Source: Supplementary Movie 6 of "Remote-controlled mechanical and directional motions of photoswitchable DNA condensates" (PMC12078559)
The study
The authors build micrometre-scale condensates from branched synthetic DNA joined by sticky ends. No cells are present. Some sticky ends carry azobenzene, which changes shape under UV and changes back under visible light. The authors test how light affects the condensates.

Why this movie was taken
It tests repeated light switching on a condensate made of light-responsive DNA (Yi) and non-responsive DNA (Y0), joined by a cross-linker. The temperature is stated as 55 °C; the motif is probably Y3x5/L0/Y0 (inferred). Single-panel greyscale wide-field fluorescence. The signal is probably Y0, labelled with Alexa405 (seen under 360–370 nm UV) and Cy3 (seen under 520–550 nm visible light), so brightness may change simply because the channel changes. Labels such as "1a–1b" and "6b–7a, Vis" appear to mark successive irradiation steps. The printed clock is in seconds and probably restarts at each step (unsure). Recording interval for such movies 0.2 s. Scale bar 50 µm.

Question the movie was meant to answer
How do the shape, size and internal arrangement of the condensate respond to each light step, and is the response the same from one cycle to the next?

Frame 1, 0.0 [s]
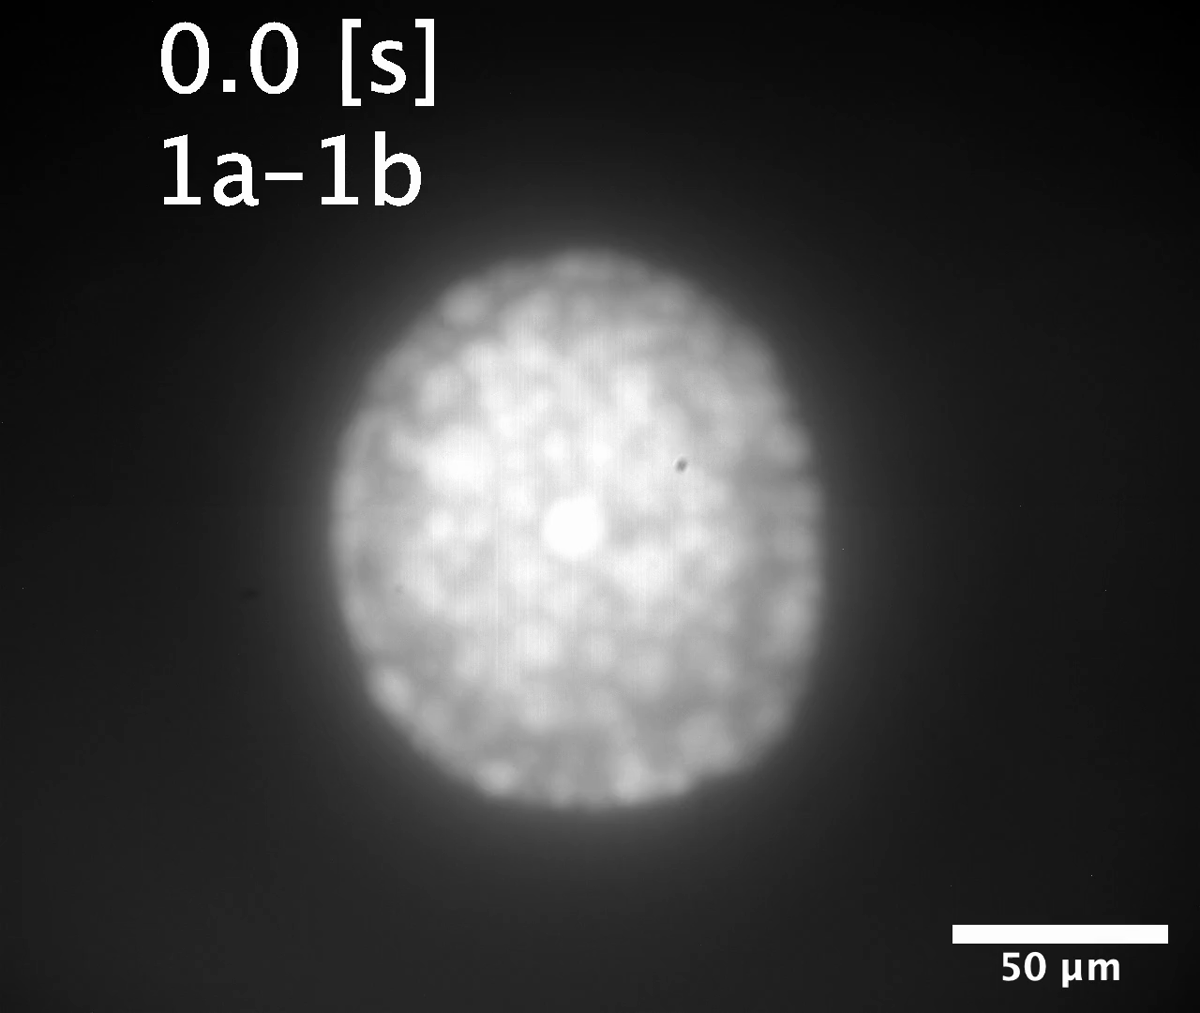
This is a cell-free droplet of synthetic DNA. Three-armed Y motifs join through short complementary sticky ends into a network whose bonds continually break and re-form, so near the melting temperature it can flow like a viscous liquid. Yi and Y0 carry different sticky ends, and the cross-linker L0 (inferred) binds both, tying two otherwise immiscible networks together. In azobenzene-modified DNA generally, the planar trans form stacks within the duplex. UV drives it to the bent cis form, which weakens pairing, and visible light restores it. UV should therefore loosen Yi bonds while leaving Y0 bonds largely intact, and the experiment asks whether the droplet's rearrangement can be repeated cycle after cycle.

The condensate starts as one cohesive, slightly oval body about 115 by 130 µm. Its smooth, mostly rounded edge fits a liquid-like material under surface tension. Inside, the DNA is not evenly mixed: many bright patches, mostly several micrometres wide, sit in a dimmer but still fluorescent matrix, with one compact, especially bright body about 14 µm across near the middle. If Y0 carries the label, the patches are probably Y0-rich domains within a Yi-rich phase, although wide-field imaging overlays different depths. A single frame cannot show whether this pattern is stable or already responding to light.

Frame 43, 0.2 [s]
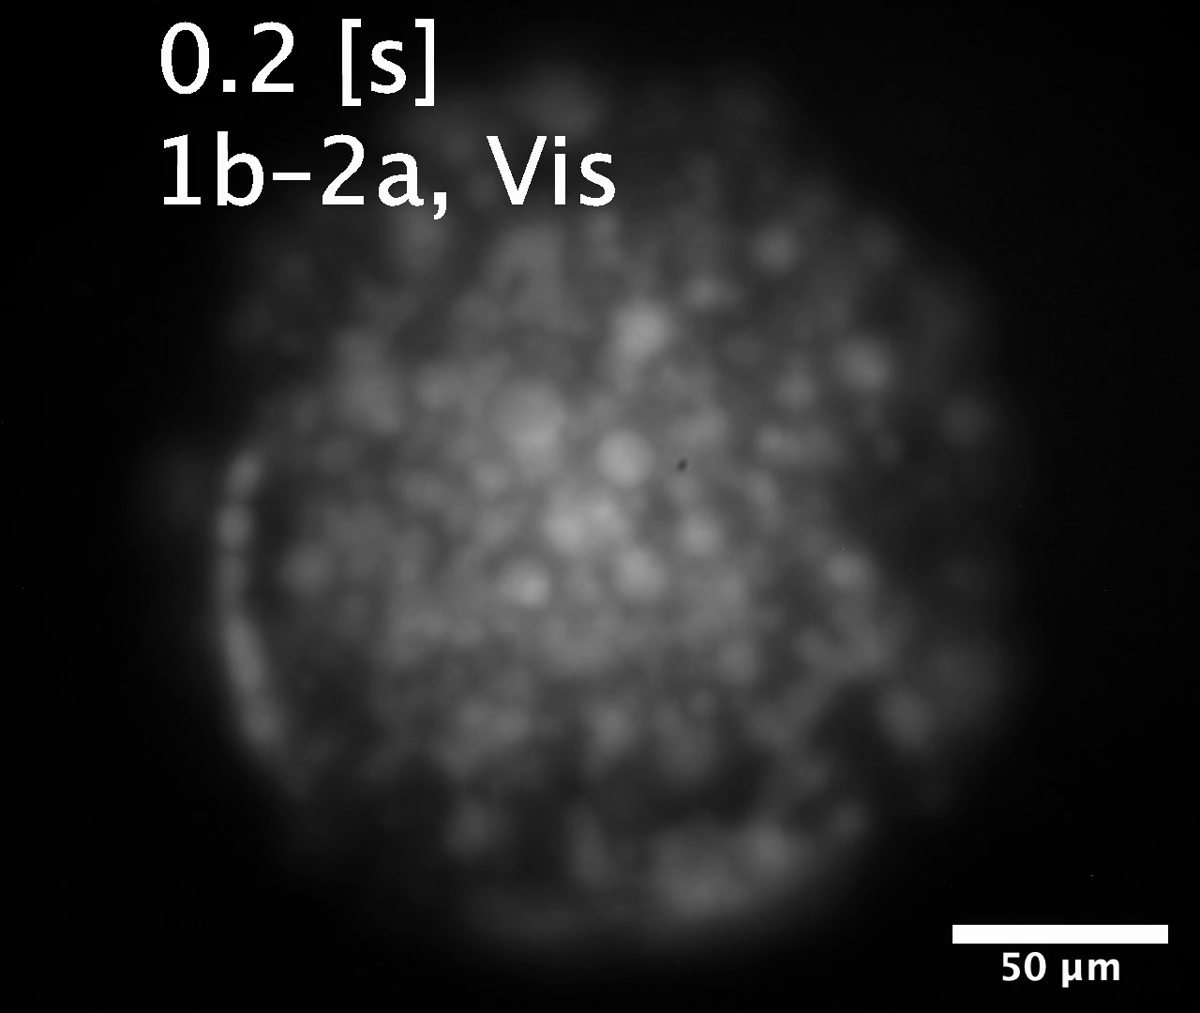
UV appears to have loosened the matrix that held the condensate together: over about 4 s, step 1a–1b (probably UV) turned the smooth droplet into an open, grainy body, roughly 185 by 210 µm across. The bright domains stay discrete as they separate and dark gaps open between them, which supports the earlier reading of Y0-rich domains whose bonds survive while Yi bonds open. A beaded arc of linked domains peels away along one flank, and others remain clustered along the lower rim, so some connections persist.

Grains this size would diffuse less than a few micrometres in that time, yet outer ones moved outward by tens of micrometres. Most keep their neighbours and move outward roughly in proportion to their distance from the centre, spreading about 1.4-fold after the first 0.8 s. The matrix is therefore probably stretched but still partly connected. It may be taking up water, or the softened body may be flattening and spreading over the surface beneath it; a view from above cannot separate these.

Visible light has only just begun, so recovery cannot yet be judged; the sudden dimming probably reflects the switch to Cy3, not lost DNA.

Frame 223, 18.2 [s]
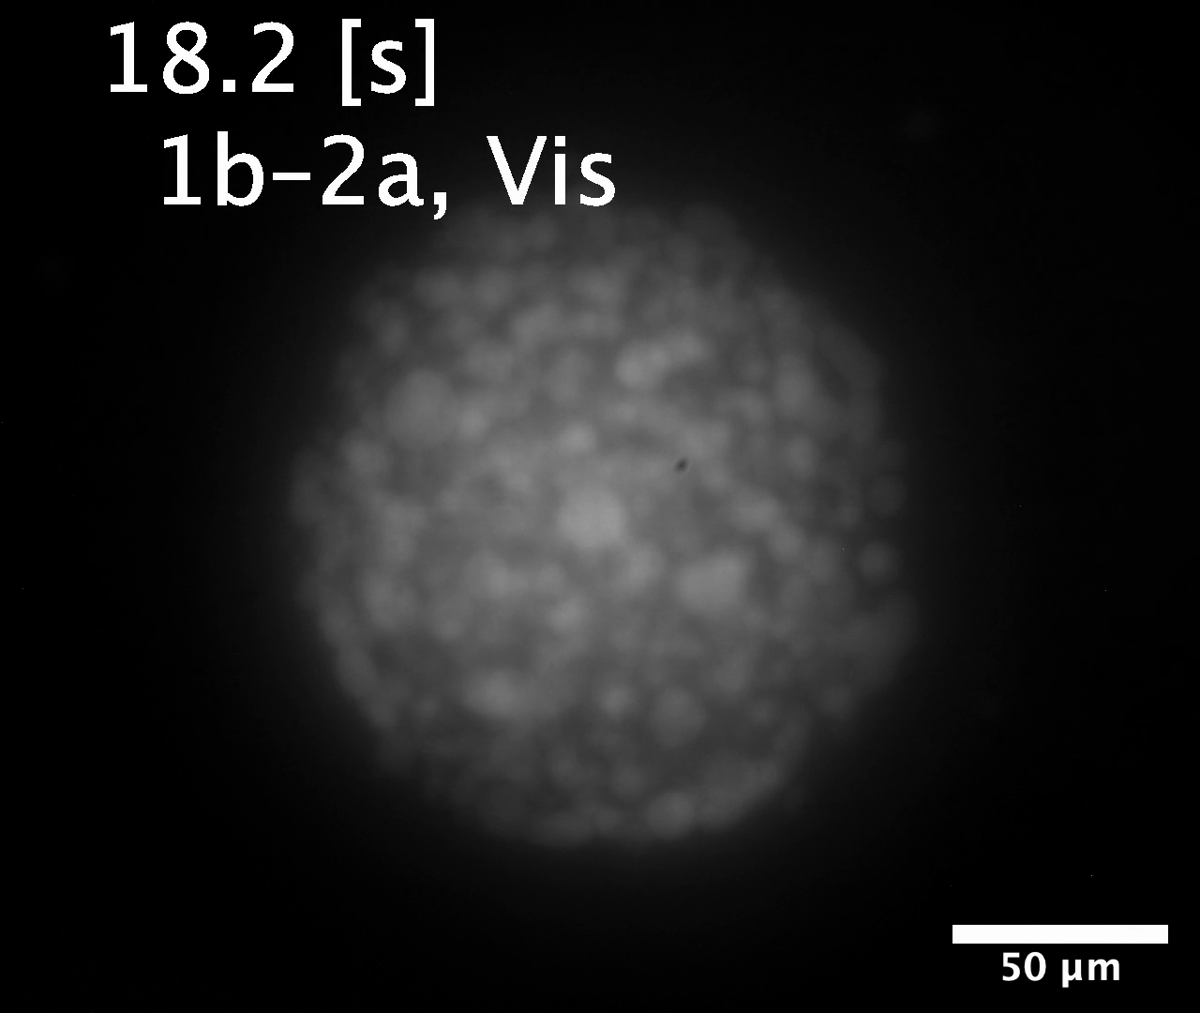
Visible light is re-forming the Yi network, and the open, grainy body is drawing back into one cohesive, nearly round condensate. Azobenzene returning to trans probably lets Yi sticky ends pair again, so the matrix expels water and pulls the domains inward. Most of the shrinkage comes in the first 6–9 s, from about 190 by 210 µm to 150 by 155 µm, then slows to roughly 143 by 149 µm, still larger than at the start.

The grains move inward together, ending at about 0.78 of their former spacing, while the flank arc and lower-rim cluster keep their places in the pattern, which diffusion alone would not produce. This again points to a matrix that UV left stretched but partly connected.

Dark gaps fill with dim material and the arc rejoins the body, yet the domains stay discrete. Between 6 and 9 s a lobed central cluster gives way to a rounded body about 15 µm wide. Neighbouring grains fade and others sharpen in the same instants, and the earlier view partly returns before changing again, so a shift of focus explains this better than fusion. The later gradual dimming is probably Cy3 bleaching.

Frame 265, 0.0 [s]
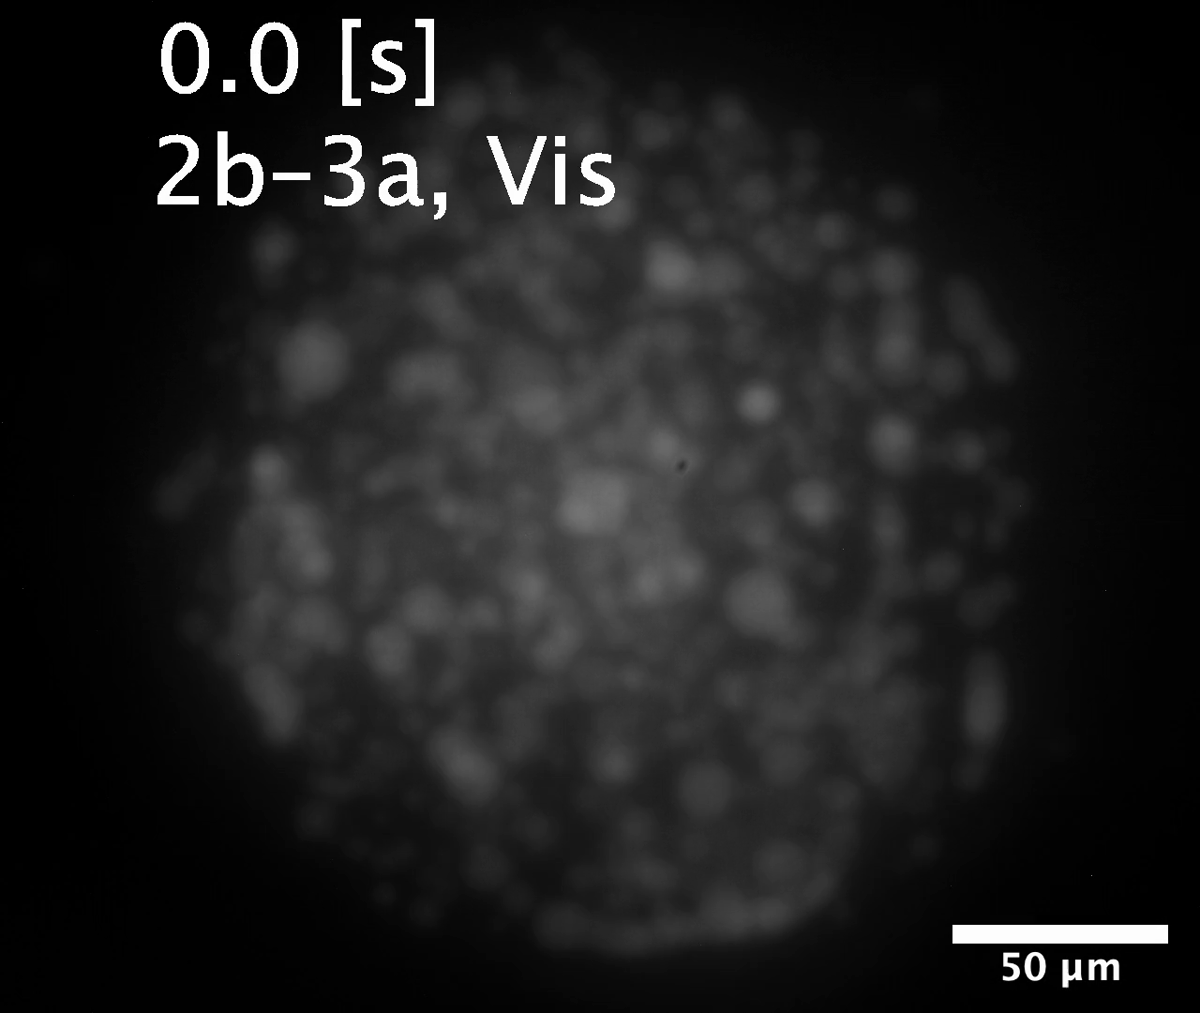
The second UV step, now labelled as such, loosens the Yi network again. The condensate swells at once, from about 145 µm to 155 µm across by 0.4 s and 170 µm by 1.0 s. It then slows, passing 190 µm by 2.6 s and reaching about 200 by 211 µm as visible light begins. An early rush that slows would fit cis-azobenzene rapidly breaking Yi bonds, letting water enter until the network approaches a new balance.

Recognisable grains move outward roughly in proportion to their distance from the central body, each ending about 1.35–1.5 times farther away. The central body stays put and about 15 µm wide. This near-uniform stretching supports a swollen, still partly connected matrix, with intact domains (probably Y0-rich) carried along; scattering by diffusion would not do this.

The lower rim persists as a chain, and beaded rows separate along one flank. The final size is close to the first cycle's, although this swelling began from a larger condensate, so expansion repeats but is not identical.

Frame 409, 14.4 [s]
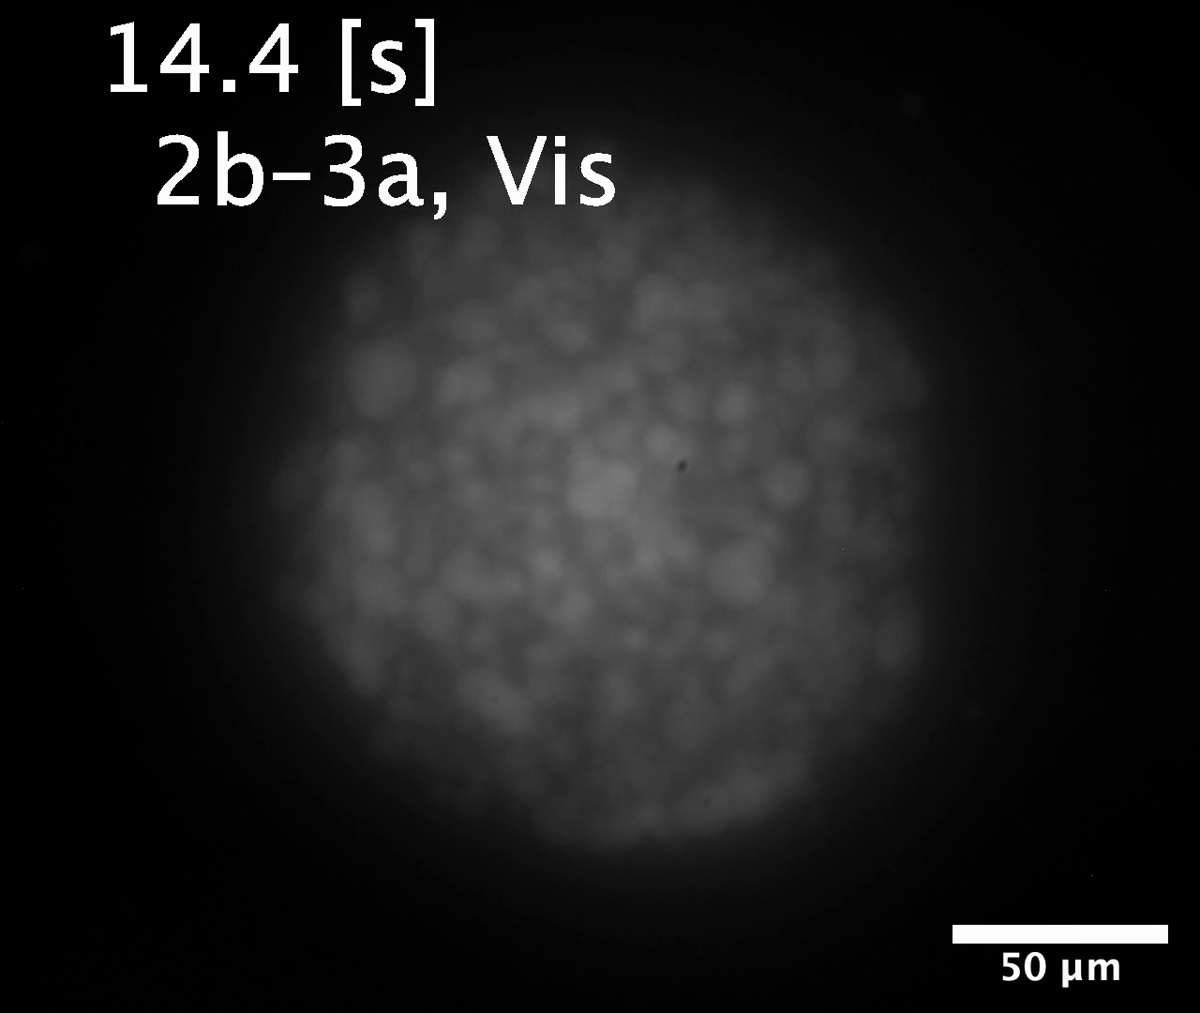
Visible light again lets the Yi network pull together, probably as azobenzene returns to trans, Yi sticky ends re-pair and the matrix expels water. Contraction is front-loaded: the condensate narrows from about 200 µm to 179 µm by 2.4 s, 167 µm by 4.8 s and 157 µm by 7.2 s, then creeps to about 149 by 157 µm. Falling driving force and a stiffening, draining network could both explain the slowing.

Recognisable domains keep their neighbours and their widths; the central body and the large flank domain stay about 15 µm across. Shrinkage therefore comes mainly from the matrix between them. Inner domains end at about 0.8 of their former distance from the centre and outer ones nearer 0.76, so the loosened periphery compacts slightly more.

Unlike in the first recovery, no clear fusion appears. The size approaches the first cycle's recovered state, well above the original 115 by 130 µm, suggesting that the first cycle left a lasting change while the later response is more repeatable.

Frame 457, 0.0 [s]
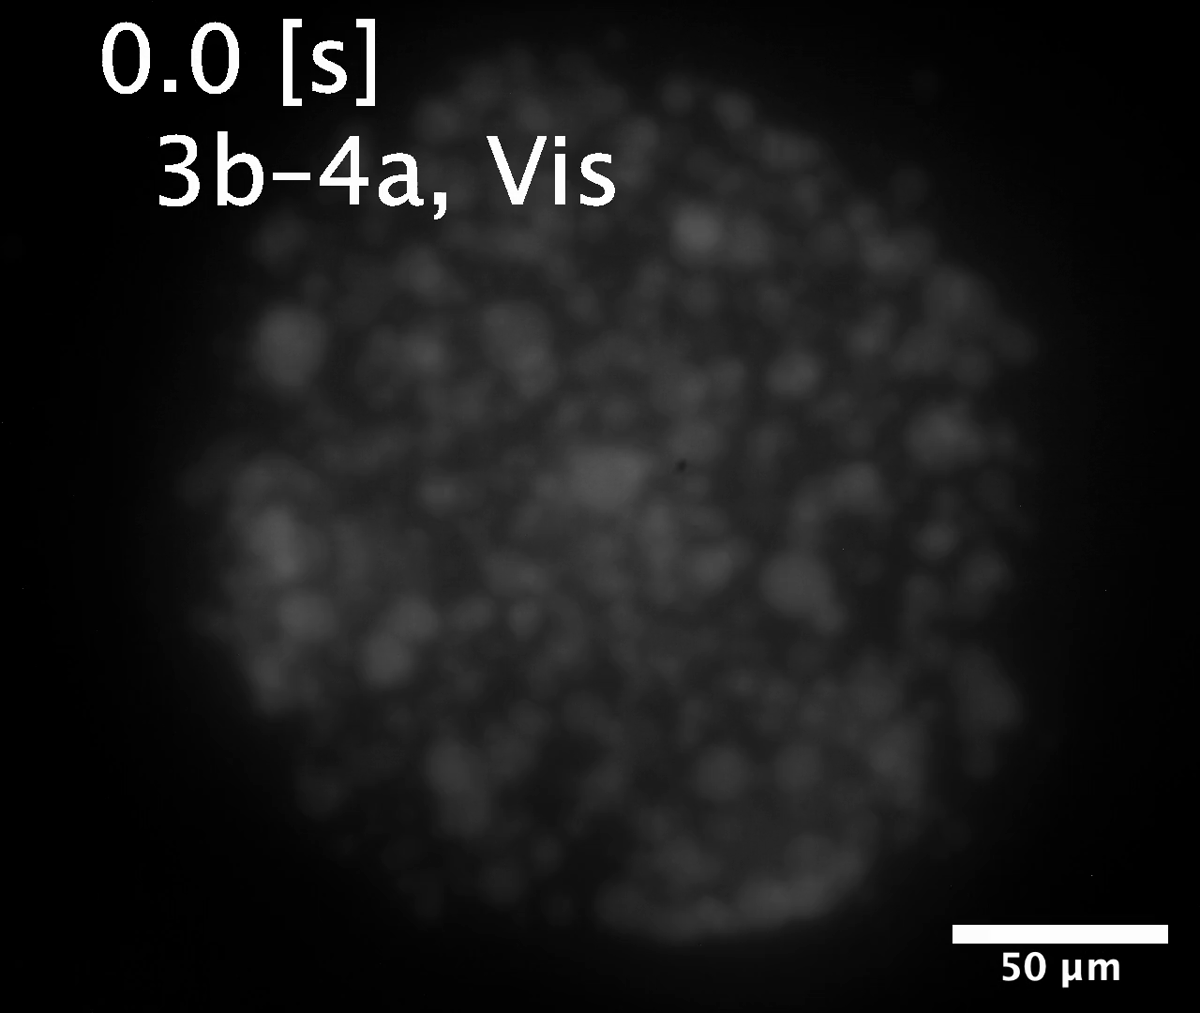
UV loosens the Yi network for a third time, and the condensate swells in much the same way, probably as cis-azobenzene opens Yi bonds and the matrix takes up water. It widens from about 149 µm to 153 µm by 0.4 s, 165 µm by 1.0 s, 179 µm by 2.0 s and 193 µm by 3.4 s. The expansion slows but shows no clear plateau, so the switch to visible light may catch the network before it reaches balance. The final outline, about 196 by 204 µm, matches the second cycle's within its blurred edge. Inside it the domains are spread farther: the large flank domain and a large domain on the opposite side end about 132 µm apart, against about 120 µm in the second cycle. The longer UV step, about 4 s instead of 3 s, could explain that.

Domains on all sides move about 1.3–1.4 times farther from the central body while the large flank domain stays about 15 µm wide, again placing the swelling in the matrix. A touching pair of domains beside the centre does not separate, so surviving, probably Y0-rich, contacts may resist the stretch. The central body becomes broader and more angular, from deformation or overlapping grains.

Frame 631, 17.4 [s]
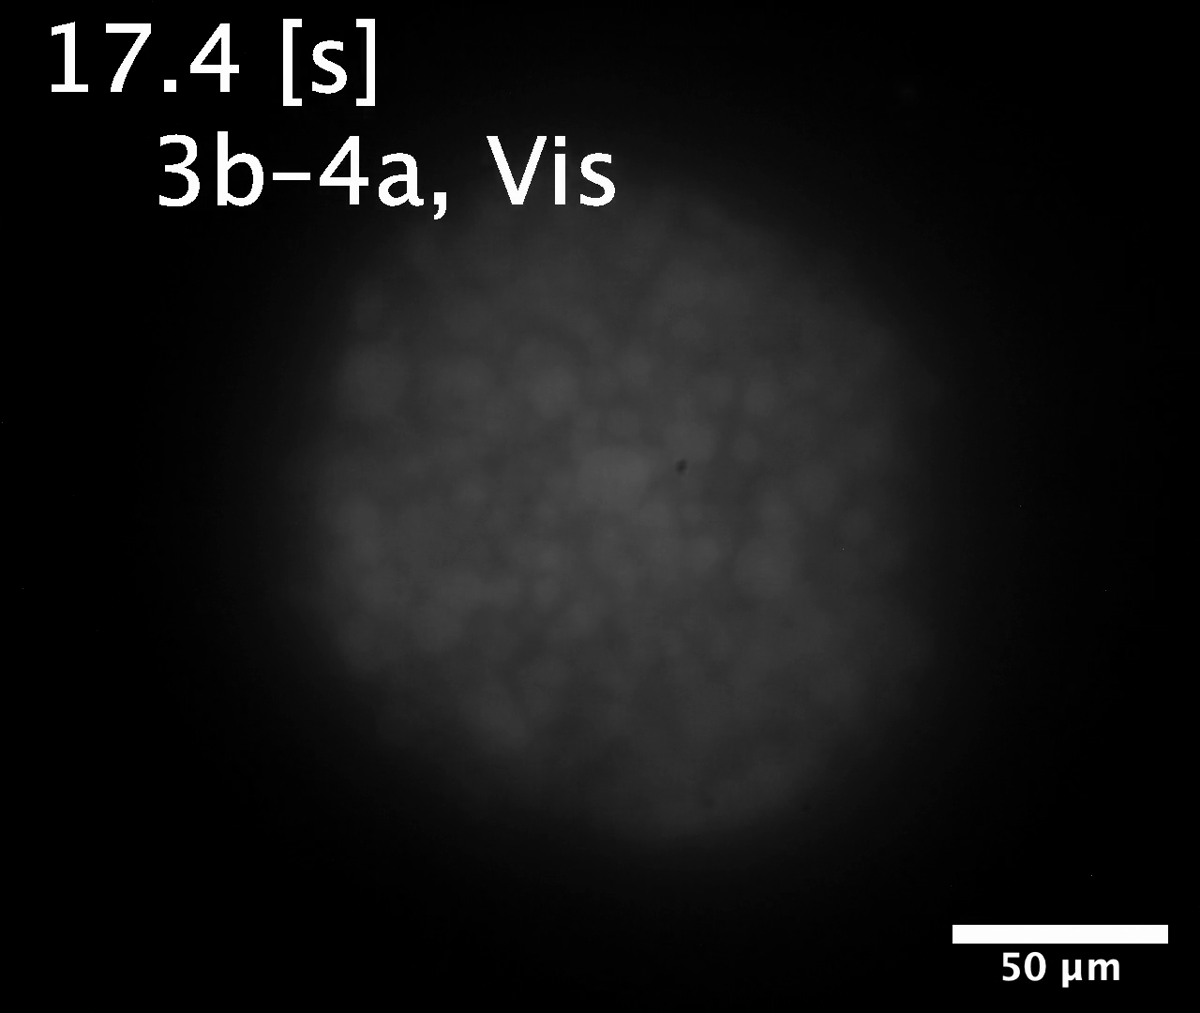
Visible light contracts the condensate for a third time, probably as trans azobenzene re-forms Yi bonds and the matrix expels water. The condensate narrows from about 194 µm to 168 µm by 3.0 s, 160 µm by 5.6 s and 154 µm by 8.6 s, then creeps to roughly 147 by 155 µm. This matches the second recovery within the uncertainty of its blurred edge, and it still does not regain its original compactness.

The large flank domain ends at about 0.77 of its former distance from the centre with its width little changed, and the nearby pair stays in contact, so the matrix again absorbs most of the shrinkage. The central body stays angular instead of rounding up, and the condensate's lower flank remains flattened. Over these seconds the network therefore behaves more like an elastic gel with memory than a freely flowing liquid, although overlapping grains could also keep the centre angular.

The domains lose contrast mainly in one abrupt, field-wide step at about 3 s, without any loss of brightness, and in a smaller step near 13 s. A focus shift explains this better than Y0 mixing into the matrix or bleaching. The last dimming comes only as the light is switched.

